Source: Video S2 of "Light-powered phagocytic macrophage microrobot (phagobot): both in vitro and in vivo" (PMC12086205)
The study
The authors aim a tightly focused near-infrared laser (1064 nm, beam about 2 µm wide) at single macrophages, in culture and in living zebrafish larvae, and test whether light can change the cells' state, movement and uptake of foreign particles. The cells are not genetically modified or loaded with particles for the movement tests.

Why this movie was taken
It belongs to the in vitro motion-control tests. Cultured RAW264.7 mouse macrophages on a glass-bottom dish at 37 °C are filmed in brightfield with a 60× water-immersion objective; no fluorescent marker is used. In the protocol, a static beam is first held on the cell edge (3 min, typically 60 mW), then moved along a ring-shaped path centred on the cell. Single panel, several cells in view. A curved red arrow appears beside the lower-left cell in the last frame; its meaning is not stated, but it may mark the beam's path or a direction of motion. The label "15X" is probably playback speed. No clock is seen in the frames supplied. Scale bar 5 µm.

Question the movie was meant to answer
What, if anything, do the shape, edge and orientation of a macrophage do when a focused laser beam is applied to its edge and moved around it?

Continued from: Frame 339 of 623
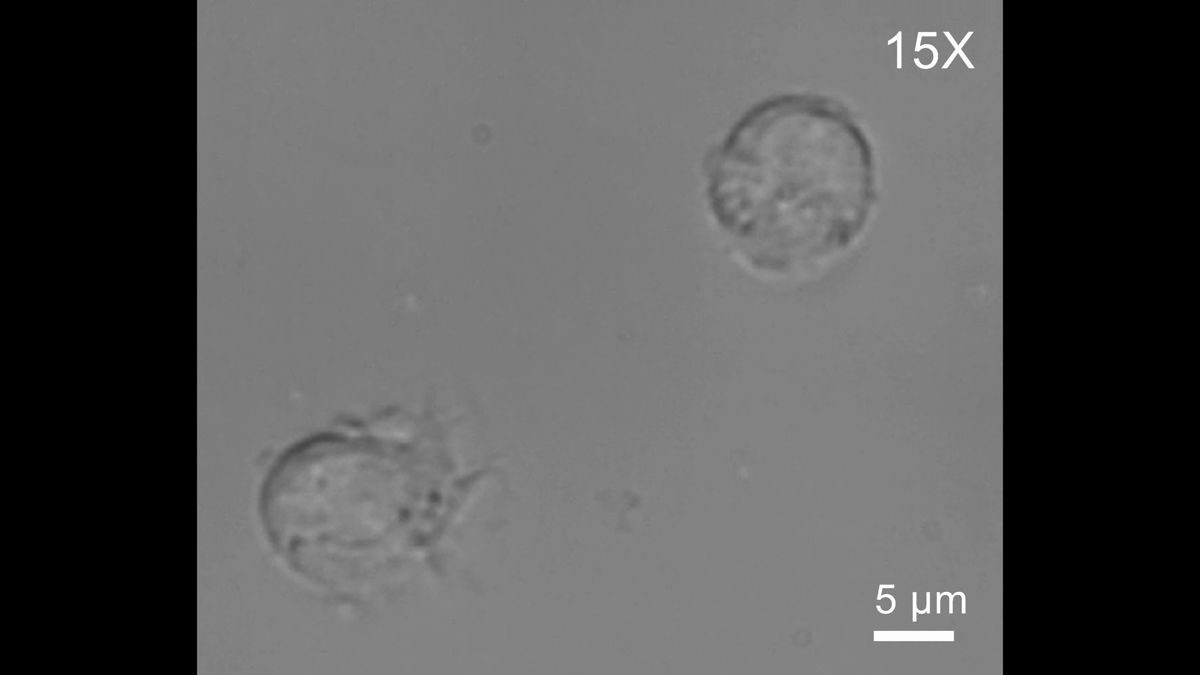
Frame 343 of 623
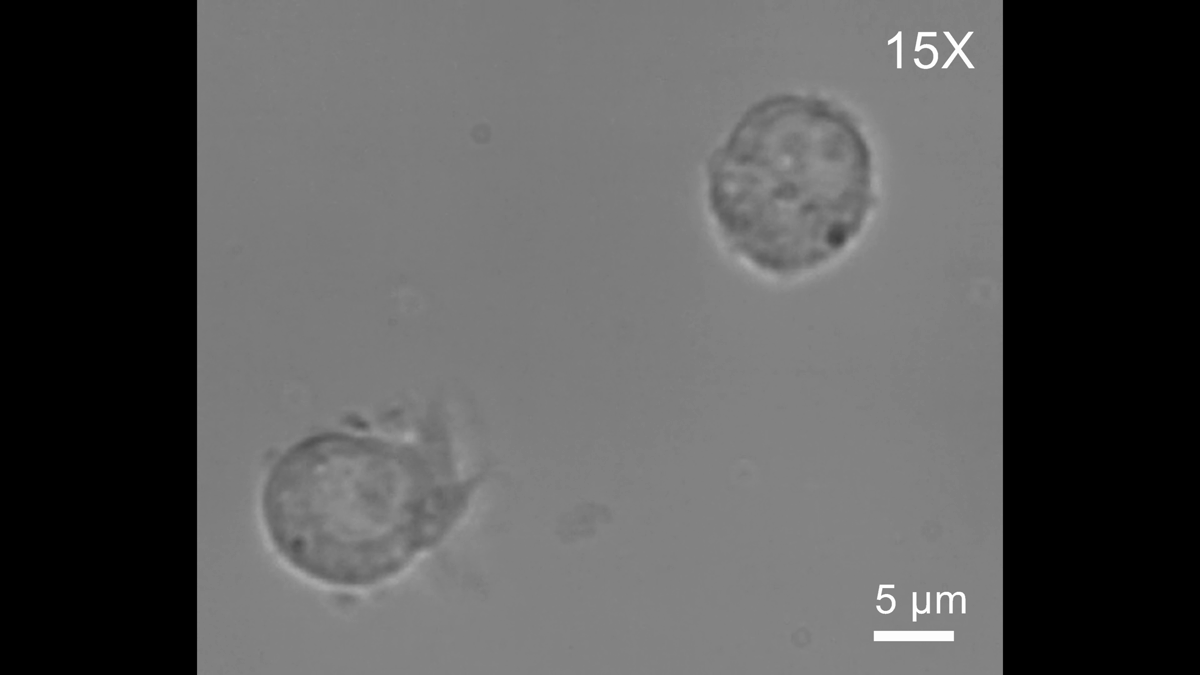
The target macrophage probably changes little here. Both cells alter in one step, far faster than actin could remodel them, so a focus jump or cut accounts for most of the difference. The new focal level is still useful: it shows the front as a broad, granule-containing cone tapering to the spike, so cytoplasm fills its base while the tip is probably held out by bundled actin or adhesion.

Further counterclockwise, the processes on the upper flank now look like a wider sheet about 3 µm long, with a concave edge between it and the cone. That suggests a second protrusive site ahead of the main front, perhaps a small lamella, though defocus could merge separate filopodia.

The spike tip does not advance, and the left-margin vesicle and upper bodies keep their places, so the body has not turned further. The pale central area is probably the nucleus. The neighbour remains compact without a comparable front; its rounder edge and darker vesicle fit the focus change.

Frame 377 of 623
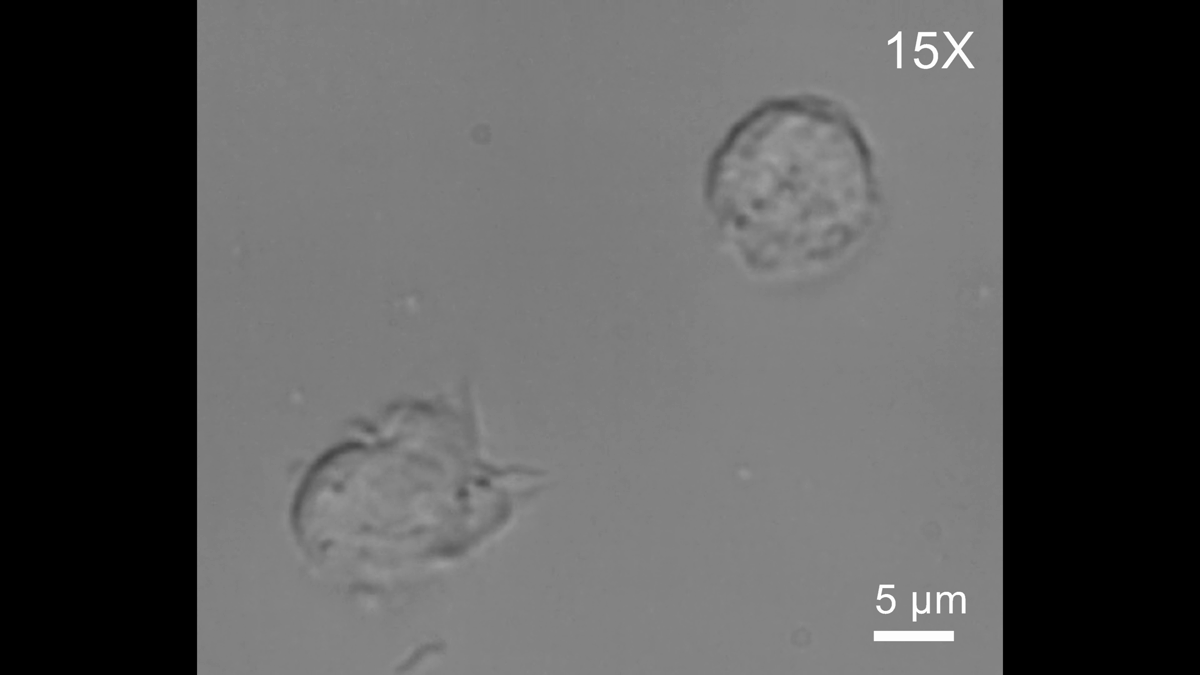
The target macrophage now moves its whole body toward its front instead of only re-aiming the edge. Its rear margin advances about 2 µm, faster late in the interval, and the rear vesicle, paired granules and attached body below travel a similar distance. The neighbour stays in place, and loose debris drifts the opposite way, so stage movement or flow is unlikely. Probably actin-driven protrusion gains footholds on the glass while myosin contraction pulls up the rear, though an optical pull on a weakly attached cell could contribute.

The possible second protrusive site is real: the sheet on the upper flank swells into a rounded lobe with a ruffled crest, separated from the body by a notch, so the front broadens counterclockwise. The earlier cone spreads into a blunt margin, while thin, probably filopodial processes extend sideways and upward. Processes below appear, then vanish, partly with focus.

The rear vesicle keeps its place within the cell, so this is mainly translocation, not rotation. The beam remains unseen.

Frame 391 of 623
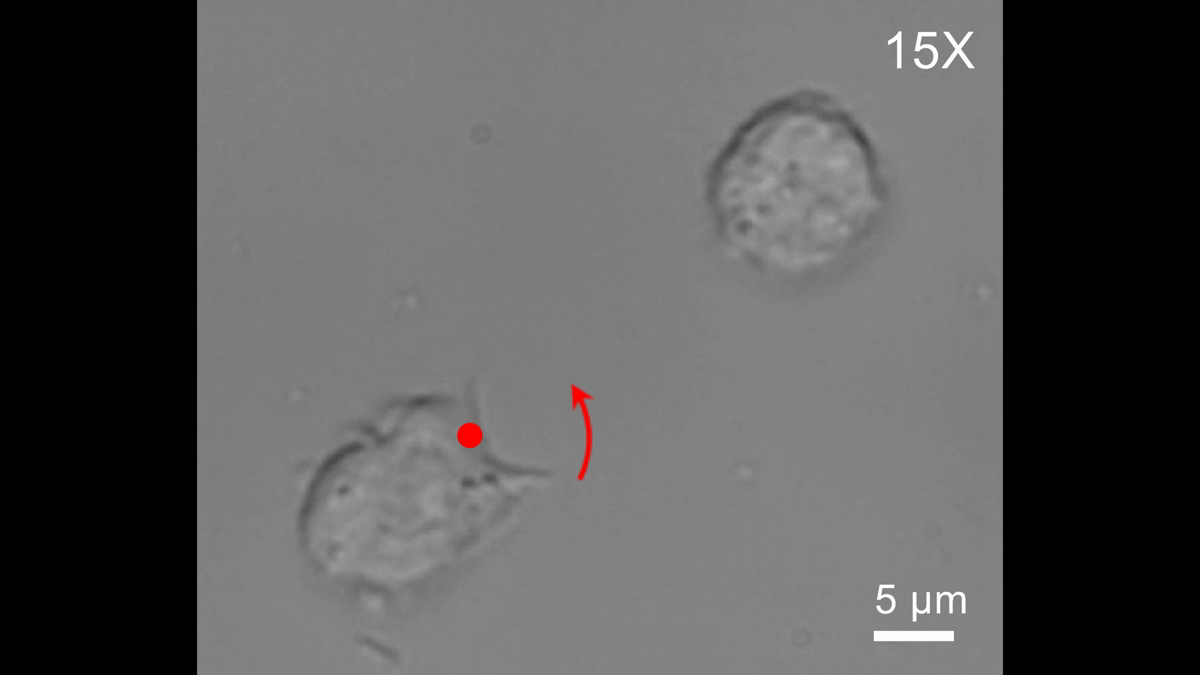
The target macrophage is settling its broadened front rather than extending it: the sideways spike and the upward process both stay about the same length. The edge between them now forms a smooth concave arc, which appears even before the sharpest focus returns. Such arcs typically form where contractile cortex pulls membrane taut between two anchored points, so both processes probably grip the glass, though the film cannot show adhesions.

The dot reappears on this flank, further counterclockwise than before, beside the upper lobe. If it marks the beam, front and stimulus still agree in direction, but the lobe formed before the dot was drawn, so their timing cannot be established.

The notch behind the lobe becomes shallower, suggesting that the lobe is merging with the body. The paired granules shift about 0.5 µm and level out slightly. The rear advances only about 0.5 µm, and the neighbour's vesicle shifts about 0.3 µm the same way, so the earlier forward movement has probably slowed, with no clear whole-cell rotation.

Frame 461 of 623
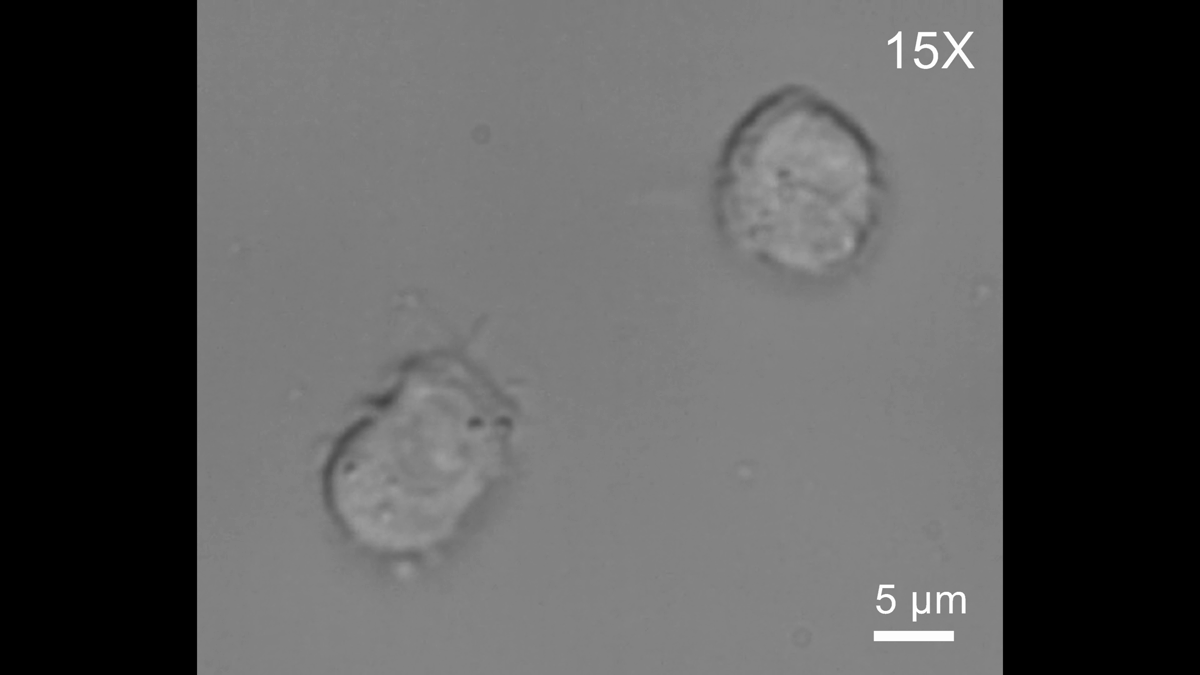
The target macrophage now turns as well as crawls, so its body is following its front. First the sideways spike pulls in, and the concave arc fills to become a broad, convex margin. Probably the old anchor released, while actin assembly and cytoplasmic flow advanced the edge. The rear and the attached body below then move steadily frontward, the attached body by about 3 µm, while nearby debris stays still.

The left-margin vesicle, paired granules and attached body keep similar spacings but reorient together by roughly 13° counterclockwise, stronger evidence of whole-body turning than before. Cortical contraction and unequal adhesion could turn the cell; optical torque remains possible.

After the dot vanishes, the front flattens into a corner-edged sheet with fine, probably filopodial processes, and the notch behind it deepens again, so the lobe has not merged with the body as I suggested. The neighbour becomes slightly pointed and shows a faint lateral process, but barely moves. This favours a local, light-linked response, although the beam remains unseen.

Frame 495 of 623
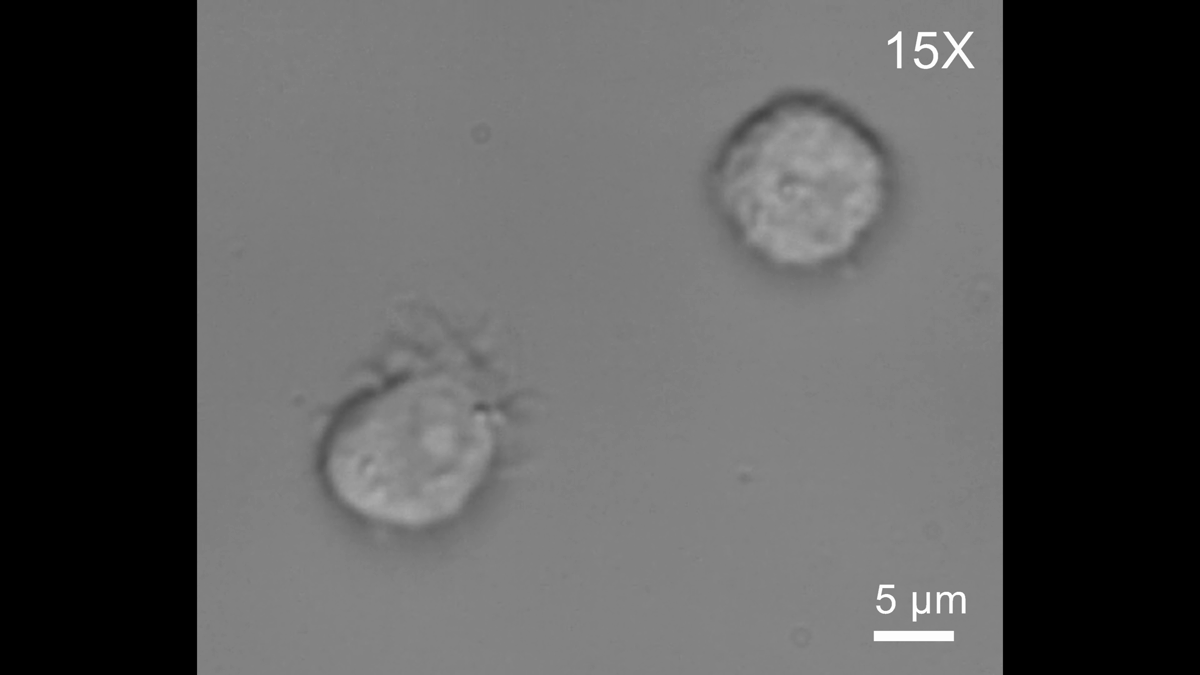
The target macrophage keeps pulling up its rear while its front stays anchored, so the body shortens and rounds. The rear margin advances steadily by about 1.5–2 µm while nearby debris stays still, yet the long front processes keep their reach. Myosin contraction behind a gripping front would do this, though adhesion itself is not visible.

The corner-edged sheet gives way to crossing strands and small rounded ruffles, and these extend counterclockwise toward the notch. Probably cytoplasm withdraws from the sheet, leaving actin-rich folds and fibres. Thin processes also fan out beside the paired granules; those lower on this flank may be retraction fibres. A gradual focus shift, strongest at the end, exaggerates both the strands and the rounding of both cells, but the neighbour shows no comparable array.

Whole-cell turning is not clearly continuing: the line from left-margin vesicle to paired granules tilts only about 5° counterclockwise, while the attached body below moves the opposite way around the edge. No dot or arrow marks the beam, so its role here remains unknown.

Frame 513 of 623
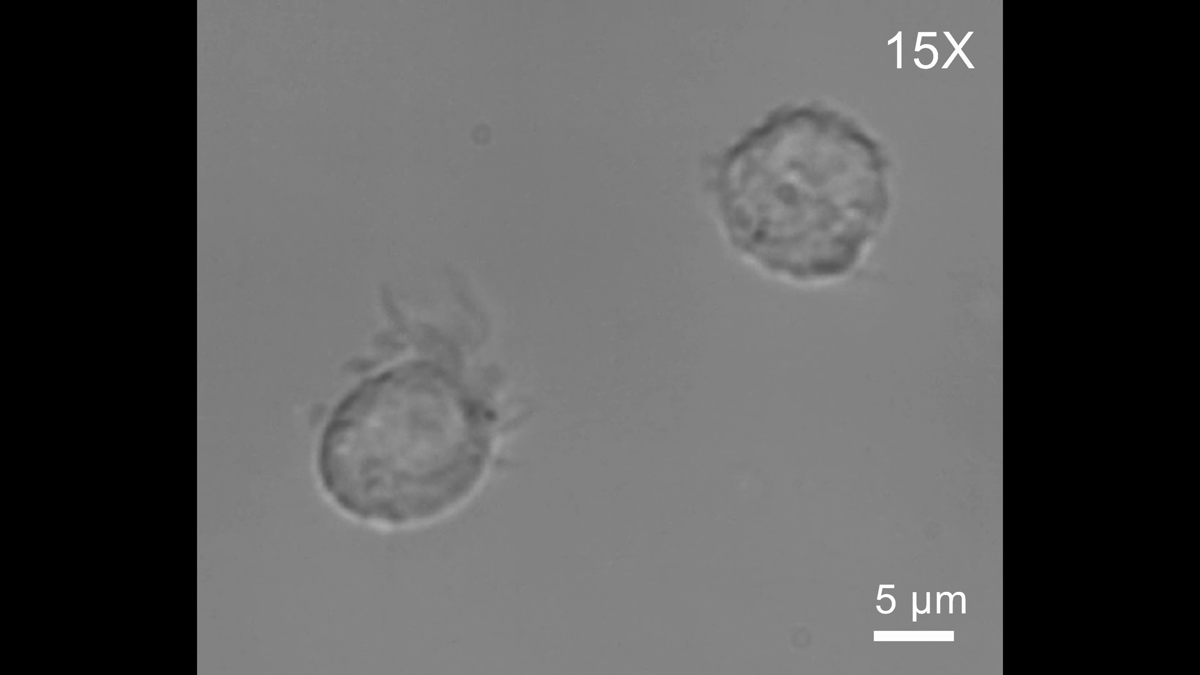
The target macrophage keeps crawling toward its front at about its previous pace, although it seems to stand still. The whole field, neighbour and glass marks included, shifts about 0.5 µm rearward early on, and the target makes up that distance over the following frames while the neighbour does not. Relative to the glass its rear therefore advances about 0.5–0.6 µm, with no clear turning. This fits continued myosin-driven retraction behind a gripping front, with no sign that the drive has weakened even though no marker is drawn.

A focus jump at the end, which changes both cells at once, reveals two long processes reaching about 5–6 µm from the body. They probably contain bundled actin, but their apparent lengthening cannot be called growth. Faint material still joins their bases, so the front sheet had not fully given way to strands, as I suggested earlier. Small rounded bodies continue counterclockwise along the upper-left margin, perhaps ruffles or processes seen end-on.

The neighbour forms a slight side corner and shows short, fine processes, but no comparable front, so the target's polarity persists.

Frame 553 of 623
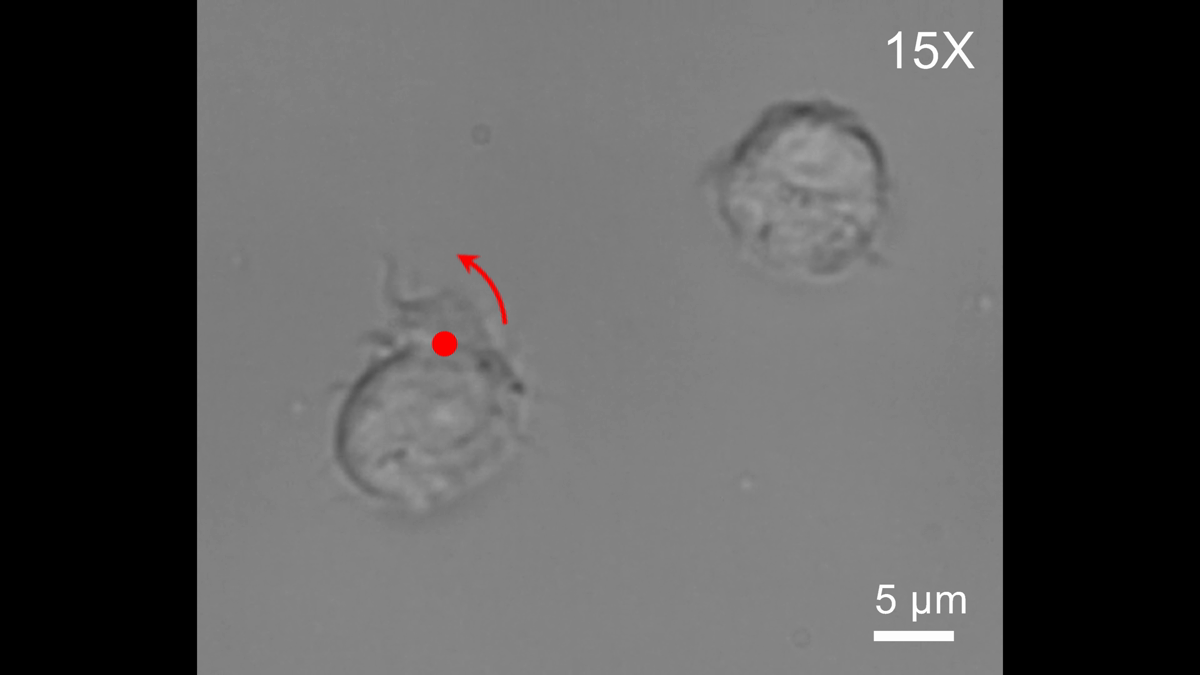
The target macrophage goes on crawling toward its front at a similar pace. Its rear and left margins each advance about 1 µm while the neighbour and nearby debris nearly hold still; the rear leads early and much of the left-margin movement comes late. The front process nearer the notch moves outward by a similar or slightly larger amount. Actin-driven advance, with myosin drawing up the rear, fits this.

The other long front process disappears, leaving a broader sheet with a scalloped edge that joins the remaining process. Actin may have filled in between the two, though focus changes too: both cells' lower margins fade. A rounded bump beside the paired granules swells, then merges into the body, like a small bleb or ruffle.

The granules separate and shift 2–3 µm counterclockwise, farther than the body, so cytoplasmic flow or slight turning is adding to crawling.

The dot returns at the base of this front, further counterclockwise than before. If it marks the beam, front and stimulus still agree, but the sheet was there before the dot was drawn.

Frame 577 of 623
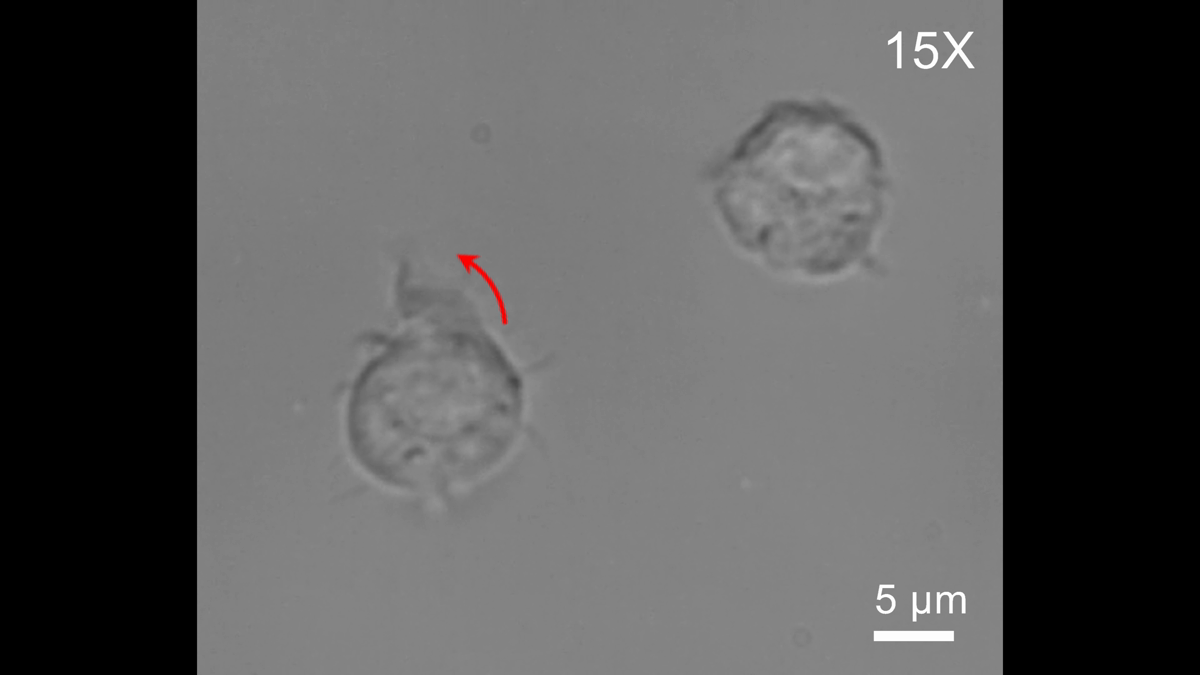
The target macrophage draws its rear toward a front that holds its reach, so the body advances and rounds up. The rear-left margin moves in steadily by about 0.8 µm, slowing late, and the rear vesicle moves about 1 µm, while nearby debris and the neighbour stay put. The granules on the opposite flank barely shift, so the cell is shortening along its axis as well as crawling. Probably myosin contracts the rear while the front sheet grips the glass. That sheet tapers from a broad base to a narrow tip, and its right edge straightens, as membrane under tension would.

The attached body below moves about 1 µm counterclockwise and the vesicle-to-granule line tilts about 5° the same way, hinting at slight turning, though rounding alone could contribute.

The dot stays still and disappears only at the very end, so no new re-aiming is shown and nothing here tells whether the front still needs the stimulus. Thin side processes become clearer partly through focus, which also sharpens the neighbour's short ones.

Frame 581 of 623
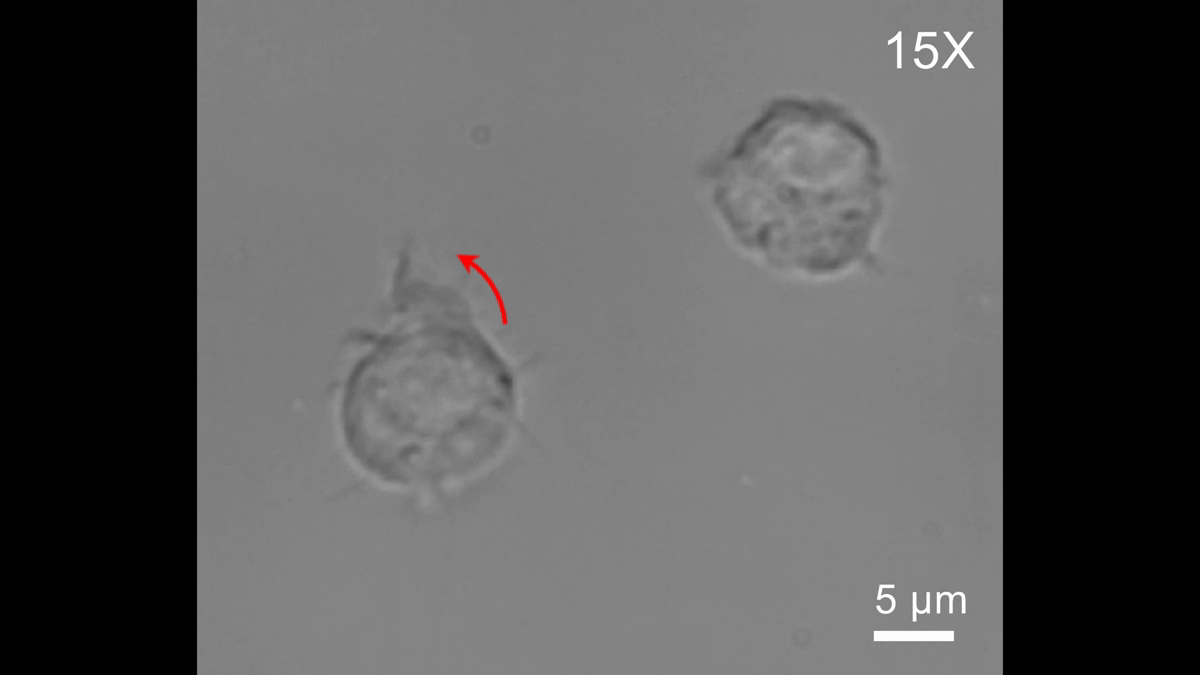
The target macrophage holds its polarity and starts to shift its body sideways. Both flanks move the same way, about 0.5 µm on the side with the granules and 0.4 µm on the other, while the neighbour and the glass marks move less than 0.1 µm in that direction. This is therefore real movement of the cell rather than drift, or contraction of one flank alone. Myosin pulling a partly attached body toward its front could do it.

A brief focus change shows the body as a flask whose contents taper through an open neck into the front, with a granule-like spot at the neck. Cytoplasm therefore probably fills the front's base, while the outer sheet and its narrow process are thinner and more likely actin-supported. When focus returns, that process looks darker, straighter and up to 1 µm longer, and a short process on the adjoining flank also reaches farther. Changing focus could produce both, so new growth is not established.

The rear vesicle and the attached body below move with the cell, giving no clear rotation.

